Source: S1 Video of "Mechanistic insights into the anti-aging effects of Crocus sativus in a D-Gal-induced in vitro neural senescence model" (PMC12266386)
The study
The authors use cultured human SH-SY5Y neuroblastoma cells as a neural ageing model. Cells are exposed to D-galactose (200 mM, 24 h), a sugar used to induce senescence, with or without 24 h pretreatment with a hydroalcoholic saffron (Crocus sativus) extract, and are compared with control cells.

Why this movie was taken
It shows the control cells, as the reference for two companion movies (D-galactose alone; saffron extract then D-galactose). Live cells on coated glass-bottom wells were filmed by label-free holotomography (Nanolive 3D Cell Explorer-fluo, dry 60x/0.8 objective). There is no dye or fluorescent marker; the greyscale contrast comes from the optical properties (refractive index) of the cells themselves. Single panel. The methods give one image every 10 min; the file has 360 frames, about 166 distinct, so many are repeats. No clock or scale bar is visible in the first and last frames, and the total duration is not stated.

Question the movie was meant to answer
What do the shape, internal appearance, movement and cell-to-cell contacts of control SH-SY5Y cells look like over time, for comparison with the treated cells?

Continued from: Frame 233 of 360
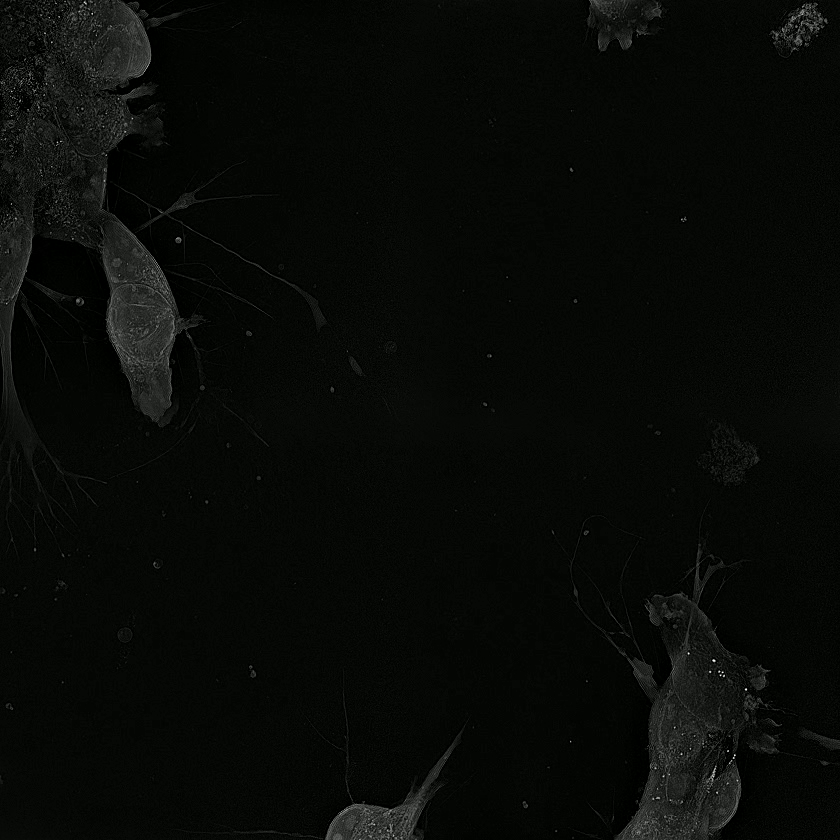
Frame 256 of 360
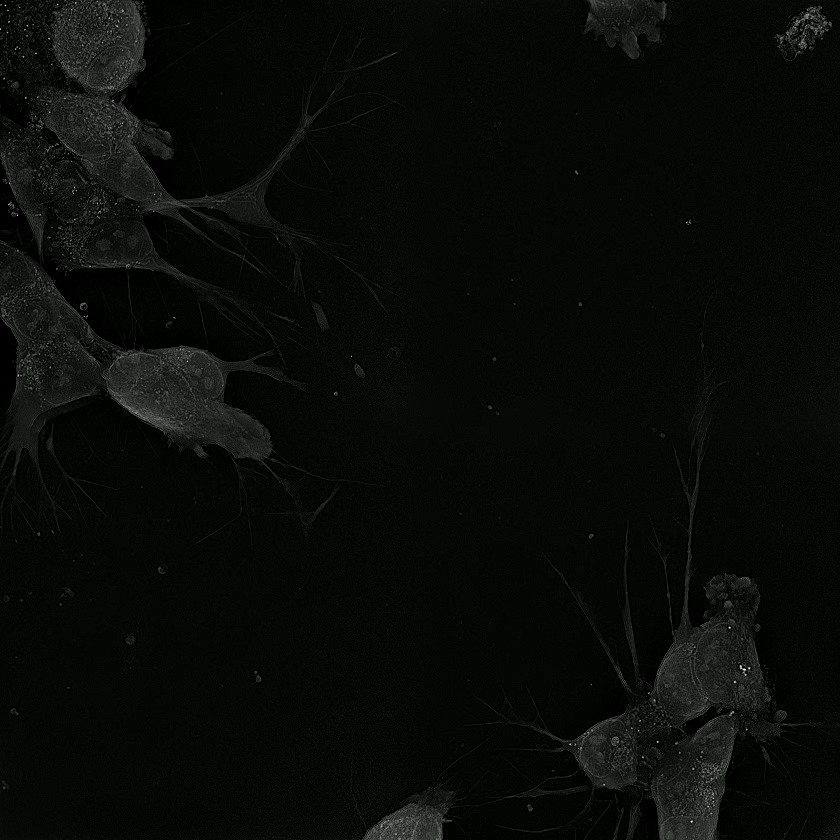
The control cells are untangling the heap into distinct, polarised cells that keep thin contacts. The emerged pair shifts from tandem to side by side as its neck to the heap thins to strands, while a thicker bridge now links it to the lower left-edge cell. Its two bodies finally overlap so closely that their border is hard to trace; fusion is not shown.

Behind them, the heap's fine, branched protrusion becomes a broad, forked arm with a growth-cone-like web, and spindle-shaped bodies extend behind it, probably through actin-driven advance with microtubules entering later. The older forked process breaks, leaving its tip as another stationary fragment, so strong tip adhesion and severing recur in these controls.

At the lower right, a process lengthens rapidly with a flattened end, then thins to a branched thread. The granular sheet beside its tip vanishes, dislodged or taken up. A rounded body then separates leftward with its own branches, while the blebbing or ruffled front repeatedly changes sides and the refractile droplets stay clustered in one cell.

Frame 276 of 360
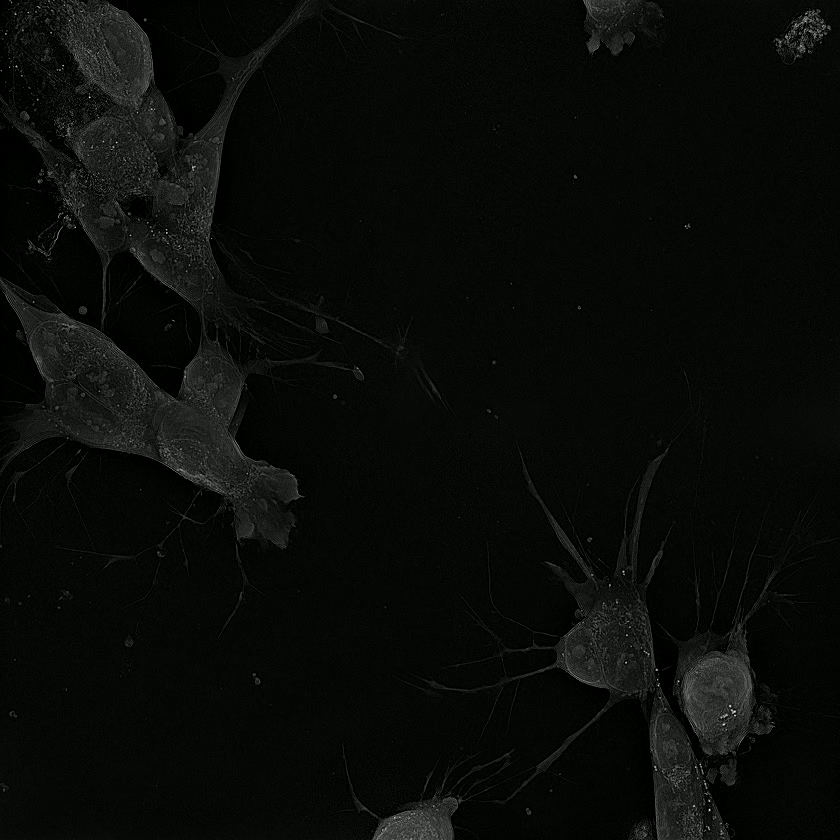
The control cells are re-polarising over fixed contacts, and the emerged pair resolves again into two cells. Their borders return early, one cell keeping a side process that lengthens to the old oval fragment, the other advancing a broad lamella that splits into lobes. This weakens fusion. The left-edge cells close up behind them as the gap at the neck disappears, while the cell above extends fine strands to the pair's upper member.

In the heap, the forked arm's web collapses to a thread as its body rounds with knobbly edges. The arm then thickens again and a tapered cell stretches along it, perhaps the same cell or a neighbour using that anchored track.

At the lower right, the droplet-bearing body shows two rounded outlines with a seam, either an overlapping pair or one binucleate cell. It loses its blebbing front, briefly extends the opposite way, then rounds on retraction fibres after its long process withdraws. A nucleus-like outline with dense, nucleolus-like spots stays visible and no chromosome plate forms, so contraction between crawling phases fits better than mitosis. Its leftward neighbour becomes multipolar with thicker processes.

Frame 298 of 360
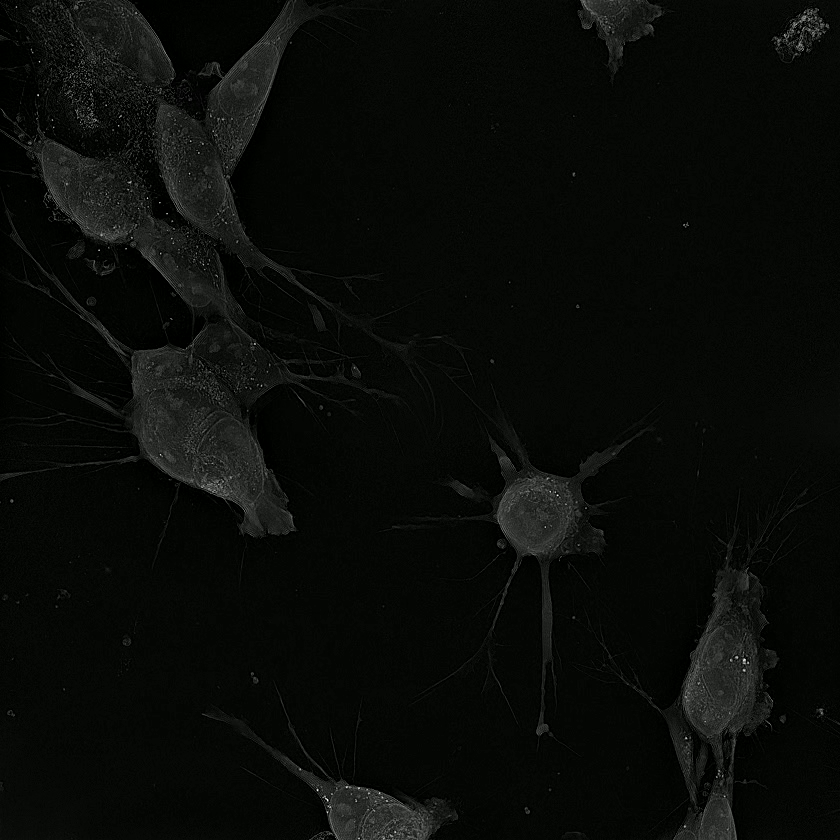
The control cells are separating under tension, and a multipolar cell breaks from its partner and rounds. At the lower right this cell crawls away from its spindle-shaped neighbour, stretching their contact into threads studded with refractile granules. The last threads give way as the body turns, in a single image step, from a two-lobed form into a near sphere on radial processes. A smooth nucleus-like outline remains inside it and no chromosome plate forms, so lost tension or contraction fits better than mitosis. In other cells, losing adhesion alone makes interphase cells round on retraction fibres much as mitotic cells do (PMC10165398). The droplet-bearing body re-elongates undivided, again with two nucleus-like outlines, which argues against mitosis there. A thin web beside it appears briefly, then shrinks.

The emerged pair and left-edge cells draw in their trailing side, leaving long retraction fibres, while the front lamella hardly advances: rear contraction here outpaces protrusion. The heap resolves into tapered cells sliding along the anchored forked arm, whose tip branches farther outward. The flat cell's granular territory widens again between them. A loop-like sheet shifts and shrinks, still fitting debris. A lower-edge cell enters behind a long process.

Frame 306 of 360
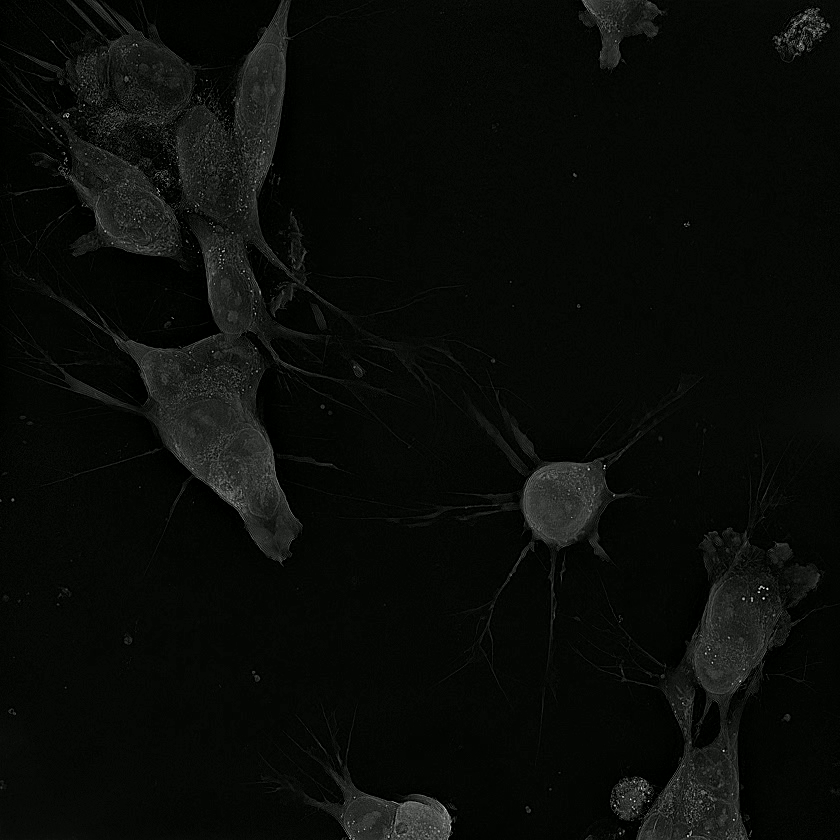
The control cells are exchanging contacts over anchored processes, while the isolated multipolar cell stays round. Its side lobe and thick processes draw in, leaving a smoother sphere on thin radial fibres. A nucleus-like outline persists without a chromosome plate, and the sphere has now lasted about 50 min, longer than the earlier dividing cell took from rounding to separation. Contraction is therefore likelier than mitosis.

In the heap, the left cell briefly sends a broad bridge to the slender middle cell, then withdraws it in the last step. The taller spindle cell slides down until its tapered end lines up with the anchored arm, which supports different cells using that track. The emerged group's upper edge becomes a taut, concave arc, probably actomyosin tension between adhesions. A ruffled strip appears beside the arm: debris or a short-lived fold.

The droplet-bearing cell replaces its leading spikes with broad, lobed lamellae as its partner moves into view. A granular sphere beside that partner may be a dying or detached cell. At the lower edge two cells with separate nucleus-like outlines lie together; the front one retracts its process, and its partner loses its lamella and rounds into a smooth, denser body, a contraction or possible mitotic entry.

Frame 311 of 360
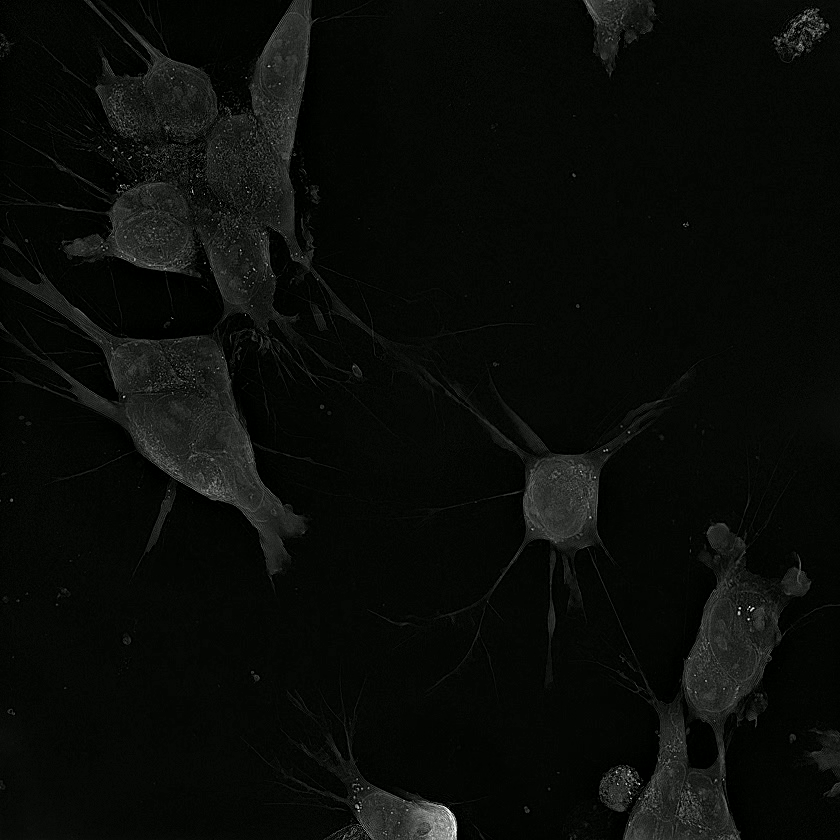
The isolated multipolar cell changes from a sphere to a slightly flatter, squared body and reconnects, which further favours contraction over mitotic entry. In the first step its sphere becomes angular, then four-cornered around one nucleus-like outline, undivided, though its footprint grows only by about a tenth. Its process toward the heap thickens and lines up with the branched tip of the anchored arm, and a fine thread later reaches the partner it had left. Contact is likely, and tension along these processes probably squares the body.

The emerged group slides back toward its trailing processes, which thicken, while its bridge to the slender middle cell narrows to a strand. Seams between its cells become clearer, further weakening fusion. The middle cell draws up and broadens, leaving curled filaments where its web was, and the left heap cell rounds.

The droplet-bearing cell's lamellae collapse to spikes, then form two club-like lobes, either blebs or short protrusions.

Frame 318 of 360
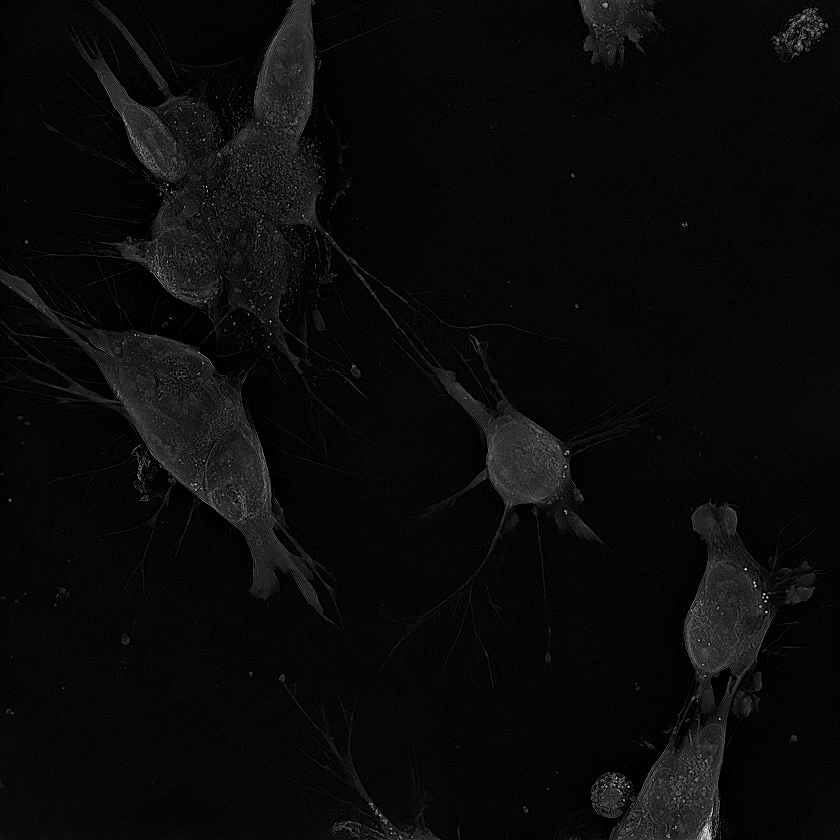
The multipolar cell gives up its sideways anchors and polarises toward the heap. Its thread to the former partner is gone after one step, so that reconnection was brief. The body then shifts toward the heap, and in the last step it becomes a teardrop behind a thickened, blunt-ended process while its opposite arm thins to fine fibres. Losing the opposing pulls probably lets tension along the heap-directed strands dominate. A small granular lamella at its rear spreads, then shrinks to a spike.

In the heap, cells close over the flat cell's granular gap, and one upper-left body stretches abruptly into a spindle. The emerged group's concave edge bulges outward as its bridge to the middle cell is reduced to fine strands, consistent with released tension, while its front splits into tapered arms.

The droplet-bearing cell narrows and its contacts with its partner thin. Its droplets spread along one flank, so their clustering is not fixed. The lower-edge cell withdraws, leaving its branched process largely anchored.

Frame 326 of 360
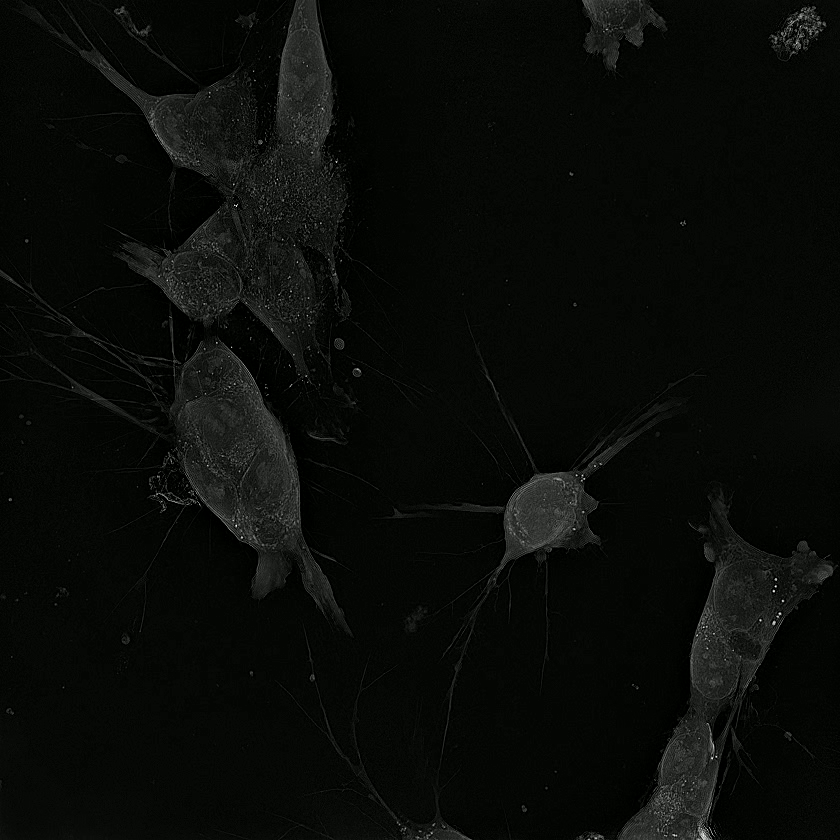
The multipolar cell loses its tether to the heap and springs away, reversing the heap-directed polarity I described. Its blunt process first splays into two lobes, then re-forms as a single tapered arm while the sideways process thickens. In the last step the heap strands are gone and the body jumps outward, becoming compact. Its remaining arms, including a lower one that lengthens to or near the lower-edge cell, probably now set the balance of pull.

The emerged group abruptly draws its thick rear processes into the body, leaving long retraction fibres, while its front barely advances. About three rounded outlines with seams appear, further weakening fusion and suggesting more than a pair. In the heap, the upper-left spindle broadens into a triangle held by a long process, and a gap opens below it.

The droplet-bearing cell spreads a three-cornered front as its threadlike contact with its partner becomes a thick neck. The two nucleus-like outlines seen in this body earlier separate more clearly, fitting an overlapping pair or a binucleate cell; the low-index oval between them could be a gap or vacuole.

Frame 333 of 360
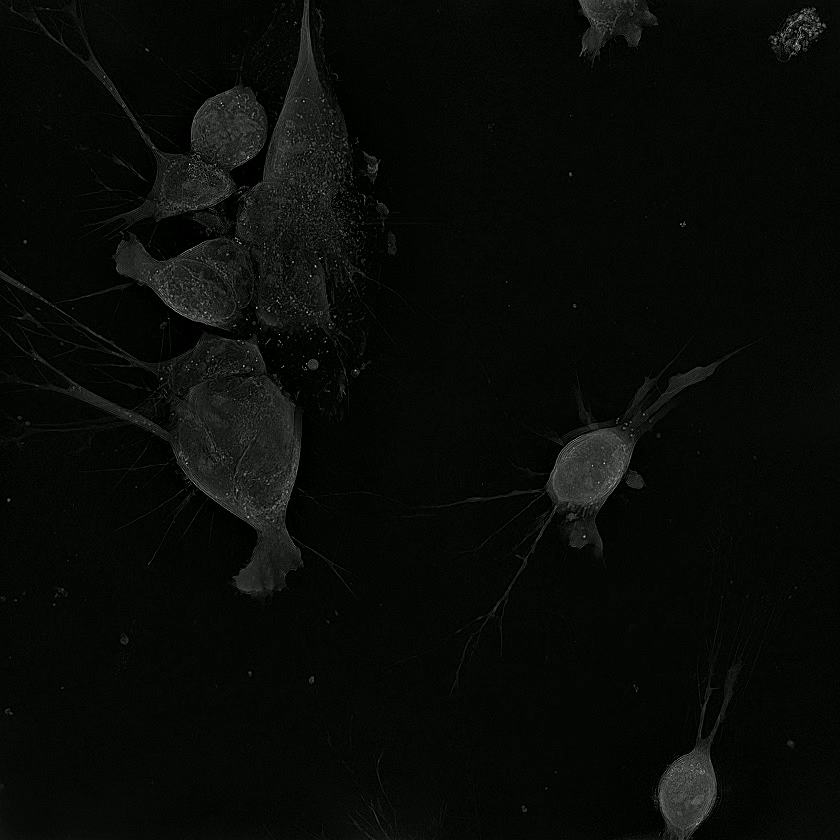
The controls abandon extended contacts, and one heap cell probably enters mitosis. The triangular body separates into a near sphere and a cell held by the long process. Two outlines were already visible, so the cells unstack rather than divide here. As the sphere rounds, its faint nucleus-like outline gives way to a uniformly mottled interior, which fits nuclear-envelope breakdown, though chromosomes are not resolved.

The droplet-bearing pair pulls back out of view. The gap-like oval between its nucleus-like outlines closes as the cells narrow, favouring a gap over a vacuole. Their broad front then collapses, leaving long retraction fibres, probably through rapid actomyosin contraction. The compact, undivided body that ends on those fibres could be either cell, since no droplet cluster is evident.

The multipolar cell loses its link to the departing lower-edge cell and repolarises away from the heap. Its body elongates toward a broadening outward process, while thin trailing fibres and a small rear lamella remain. The tall spindle widens until its border blends with the flat cell's granular territory.

The emerged group merges its front arms into one fan-shaped lamella, and its rear processes thicken again, so withdrawal had left reusable tracks. The loop-like sheet on its flank disappears.

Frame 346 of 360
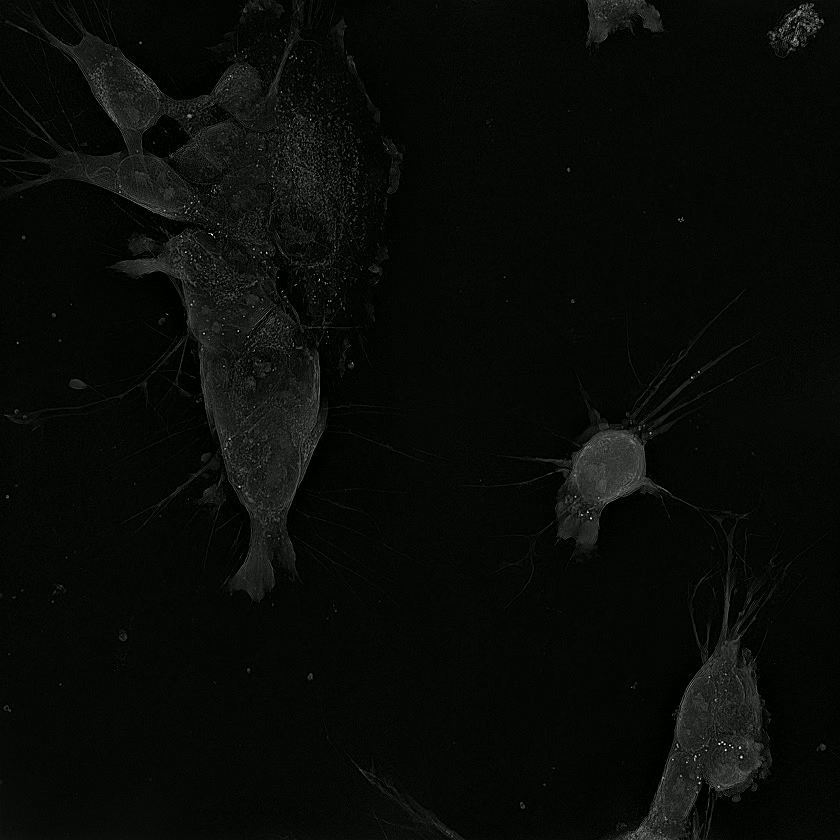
One control cell divides in the heap, and a second probably divides at the lower right. The heap's sphere becomes smoother, forms a dense central band like a metaphase plate and lifts away from its neighbours. Soon two smaller round bodies lie side by side in its place, joined at one point and each holding a dense curved mass, as separated chromosomes would look. They then spread and rejoin the heap. The furrow itself falls between images, but rounding, plate and paired masses make mitosis very likely.

The droplet-bearing group returns with a single rounded body behind an oval, nucleated cell; in the next image there are two smaller spheres there, one holding the droplet cluster. They bleb, flatten and re-spread like daughters, although two cells rounding together remain possible.

The neighbouring process-held cell lengthens into a spindle and bridges toward one daughter and the cell below. As the tall spindle draws in, the flat cell's granular territory widens around a nucleus-like outline. The emerged group closes its gap with the middle cell and elongates, probably under tension; its thick rear process thins and leaves an oval fragment, another severed anchor.

The multipolar cell stays rounded and loses its broad outward process, while a fine strand reaches or nears the returning droplet-bearing group.

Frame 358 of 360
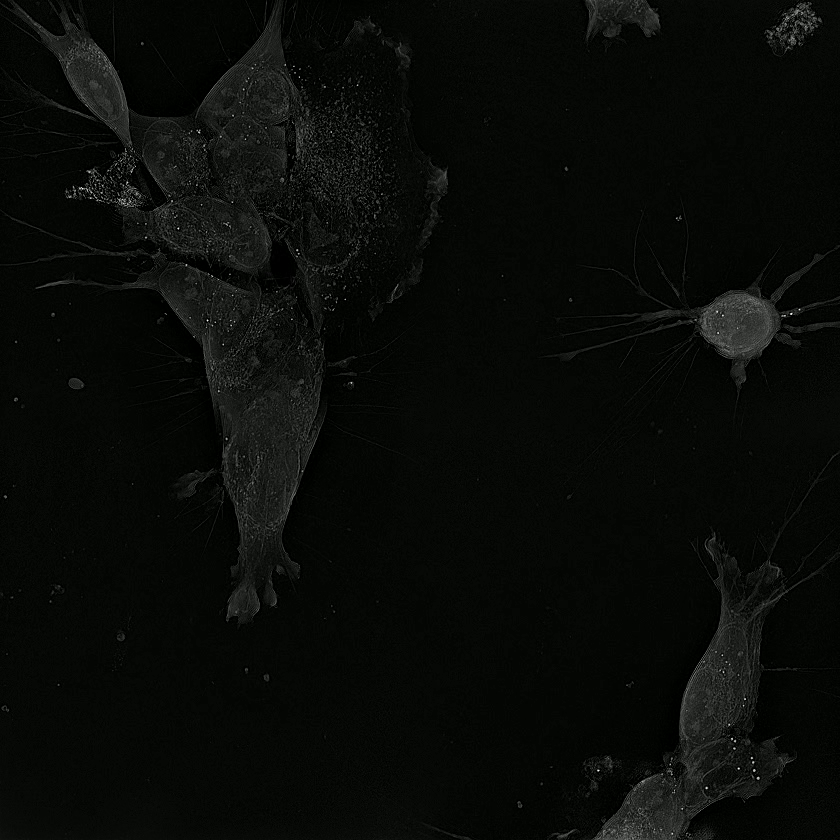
The multipolar cell breaks free by releasing its rear. Its strand to the droplet-bearing group thins and disappears while the body stretches between the rear lamella and the opposite processes. The lamella then collapses abruptly into straight retraction fibres, and the cell springs away over two steps, becoming round but undivided. Rear adhesions probably failed under actomyosin tension.

In the heap, one daughter rounds up again for several steps, then flattens into a triangular cell on the anchored process. It shows a nucleus with nucleolus-like spots, so this rounding was not another mitosis. The neighbouring spindle draws its side process in and becomes oval, opening a gap above the emerged group. The flat cell spreads outward behind a ruffled lamella with its granules dispersed, so its flatness is still dynamic. A granular sheet appears abruptly beside the heap, possibly debris.

The droplet-bearing group's leading cell replaces filopodia with a forked, ruffled front, while the droplet cell spreads sideways, again with a flat, ruffled edge.

